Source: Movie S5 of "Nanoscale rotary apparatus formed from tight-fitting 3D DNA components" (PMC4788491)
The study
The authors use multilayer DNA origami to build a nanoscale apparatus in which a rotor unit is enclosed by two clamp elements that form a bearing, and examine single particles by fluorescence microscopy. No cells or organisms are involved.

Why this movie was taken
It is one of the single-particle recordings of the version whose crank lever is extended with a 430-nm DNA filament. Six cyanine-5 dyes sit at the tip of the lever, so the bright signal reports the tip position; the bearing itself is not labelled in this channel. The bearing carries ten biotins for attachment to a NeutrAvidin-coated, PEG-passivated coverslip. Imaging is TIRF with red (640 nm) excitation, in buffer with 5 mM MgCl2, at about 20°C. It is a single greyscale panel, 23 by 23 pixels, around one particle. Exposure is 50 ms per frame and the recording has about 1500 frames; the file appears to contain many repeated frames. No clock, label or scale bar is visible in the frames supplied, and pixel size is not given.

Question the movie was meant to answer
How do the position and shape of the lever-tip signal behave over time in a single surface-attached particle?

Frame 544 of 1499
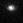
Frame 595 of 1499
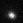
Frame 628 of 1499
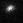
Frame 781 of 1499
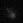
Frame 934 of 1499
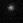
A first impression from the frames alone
The tip's light fills the centre, suggesting an inward or tilted lever state. Seen: the signal runs through the space between sectors at 413 and 585, and at 1169 it is one patch near the pivot with neither sector clearly lit. Established: a rigid lever of fixed length turning flat puts its tip on the rim, leaving the centre dark, and TIRF excitation weakens with height. Inference: the notes find little loss of total light in unsettled exposures before the drop, so a tip pointing straight up for long is unlikely; partial tilt, filament bending, a joint that folds, or a swivelling mount are better candidates. Frame 1169 could be a short-lived third state and not only a blurred crossing. Optical blur of a one-sided arc could fill part of the centre.

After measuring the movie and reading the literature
Switching rotor's tip cuts inside its circle
In one DNA rotor that flips between two resting positions, about half to two thirds of the in-between images (49 to 61 of 90) place the tip's light inside any fixed flat circle we tried, so a rigid arm on a fixed pivot is unlikely, though the cause is untested.

The limits come first. This is one particle, one exposure in three was decoded, and nothing marks its rotation centre. The test that would identify the cause, fast imaging with a labelled bearing and a height readout, cannot be run here.

A rigid crank turning flat about a fixed pivot keeps its glowing tip on one rim. Movie S5 was published as a particle resting at two opposite sockets and swinging between them. The first reader saw light filling the space between. It is there.

Movie S4, with the same long lever, is the control: a circle of radius about 4.3 pixels, spot scatter 0.15 pixels, a dark centre. I rebuilt exposures from point images on a rim and asked when interior light was also needed. In S5 this happened in 49 to 61 of 90 mid-position exposures, for circles of radius 3.9 to 7 pixels; in S4, in 3 of 500. Synthetic rim-only versions give an interior share of 0.04 where the data give 0.40. The authors' raw-frame sheet shows filled crossings as well.

Several measurements count against a stronger claim. Displacing the S4 centre by one pixel creates hits in 39% of its exposures, so the test depends on the centre. Between 15 and 42 of 232 docked S5 exposures register too, for radii near 4. Frames 413 and 585 are robust, but frame 1169 fits on the rim of a larger circle. A rim whose centre may shift in each exposure removes most of the misfit in S5, while S4 asks for no shift. The light may therefore be inside a fixed rim because the pivot moves, not because the lever folds inwards.

The cause is inference. A loose or oblique mount is most likely. The paper already describes tips moving over a half sphere, attributed to a single anchoring bond, and a half-circle class. Simple tilt is awkward, since the tip should rise far enough to dim in evanescent light, yet mid exposures lose only 0-4%; the illumination depth was not found. Bending remains possible, and a later DNA motor's arm is described as bending to cross obstacles.

A third resting state is not supported: mid exposures follow one another 17 times, within the shuffled range of 10 to 22. Anything shorter than 150 ms is untested.

What remains is small: one particle classed as a planar switch also departs from a fixed flat circle, a milder case of behaviour the authors reported in others.

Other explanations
1. Blur of a rigid flat arc on a fixed pivot: about 0.13. For: 50-ms exposures, frequent crossings; the centre is uncertain and a wrong centre by 1 px alone creates hits in 39% of S4 exposures; frame 1168 is explained by R 7. Against: circles from R 3.9 to 7 all leave 49-61 of 90 failing; a freed circle still fails on held-out frames; rim-only synthetics give 0.04.
2. Pivot or mount shifting, with the tip still on a rim around it: included in the best explanation. This is not a true inward lever state, so it weakens that wording.
3. Mixture of two docked positions within an exposure: real for two-spot frames (409, 397), cannot make a compact spot between clusters 7.7 px apart.
4. Long-lived third docked state: about 0.04. No persistence or cluster.
5. Tip pointing straight up: about 0.03. No dimming; minor width only slightly larger (2.1-2.3 against 1.8-2.0 px).
6. Compression, drift, saturation: about 0.03. Raw Fig. S10 shows filled crossings; S4 in the same 23 by 23 pixel format is clean; at most 4 saturated pixels in a frame.

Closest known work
PMC4788491 (source, opened): nearest. It already reports tips leaving the flat circle (half-sphere class) with a loose-anchor explanation. What is left as new is only a measurement that one particle presented as a planar two-socket switch also departs from a fixed flat circle during crossings.
PMC9300469 (DNA rotary ratchet motor, opened in excerpts): 550-nm rigid but elastic arm on a labelled platform, tip tracked by centroid; the arm must bend upwards to pass obstacles, so arm bending during crossings is a known idea. Different device; no interior-light test in the excerpts read.
PMC11066961 (opened in excerpts): 463-nm arm on a flexible joint, tip tracked around a fitted centre; interior positions not addressed in the excerpts read.
PMC8654862 (keyword search in text returned no match): only its abstract was seen.

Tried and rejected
Fixed circles from R 3.9 to 7: none clears the misfit. Ellipse: better, not sufficient, and its two fits disagree. Moving pivot: recovers most of it, kept as part of the explanation. Simple arc-blur curve: it failed to describe S4, so it was dropped in favour of S4 and synthetic controls. Swapped point-spread functions: no effect. Off-centre S4 control: showed the test is sensitive to centre error, which weakens single-frame claims. Dimming as a sign of height: 0-4% only. Third-state persistence: at chance. The suggested repetition of file frames could not be tested with every third frame decoded; Fig. S10 and Fig. 3E show exposures changing.

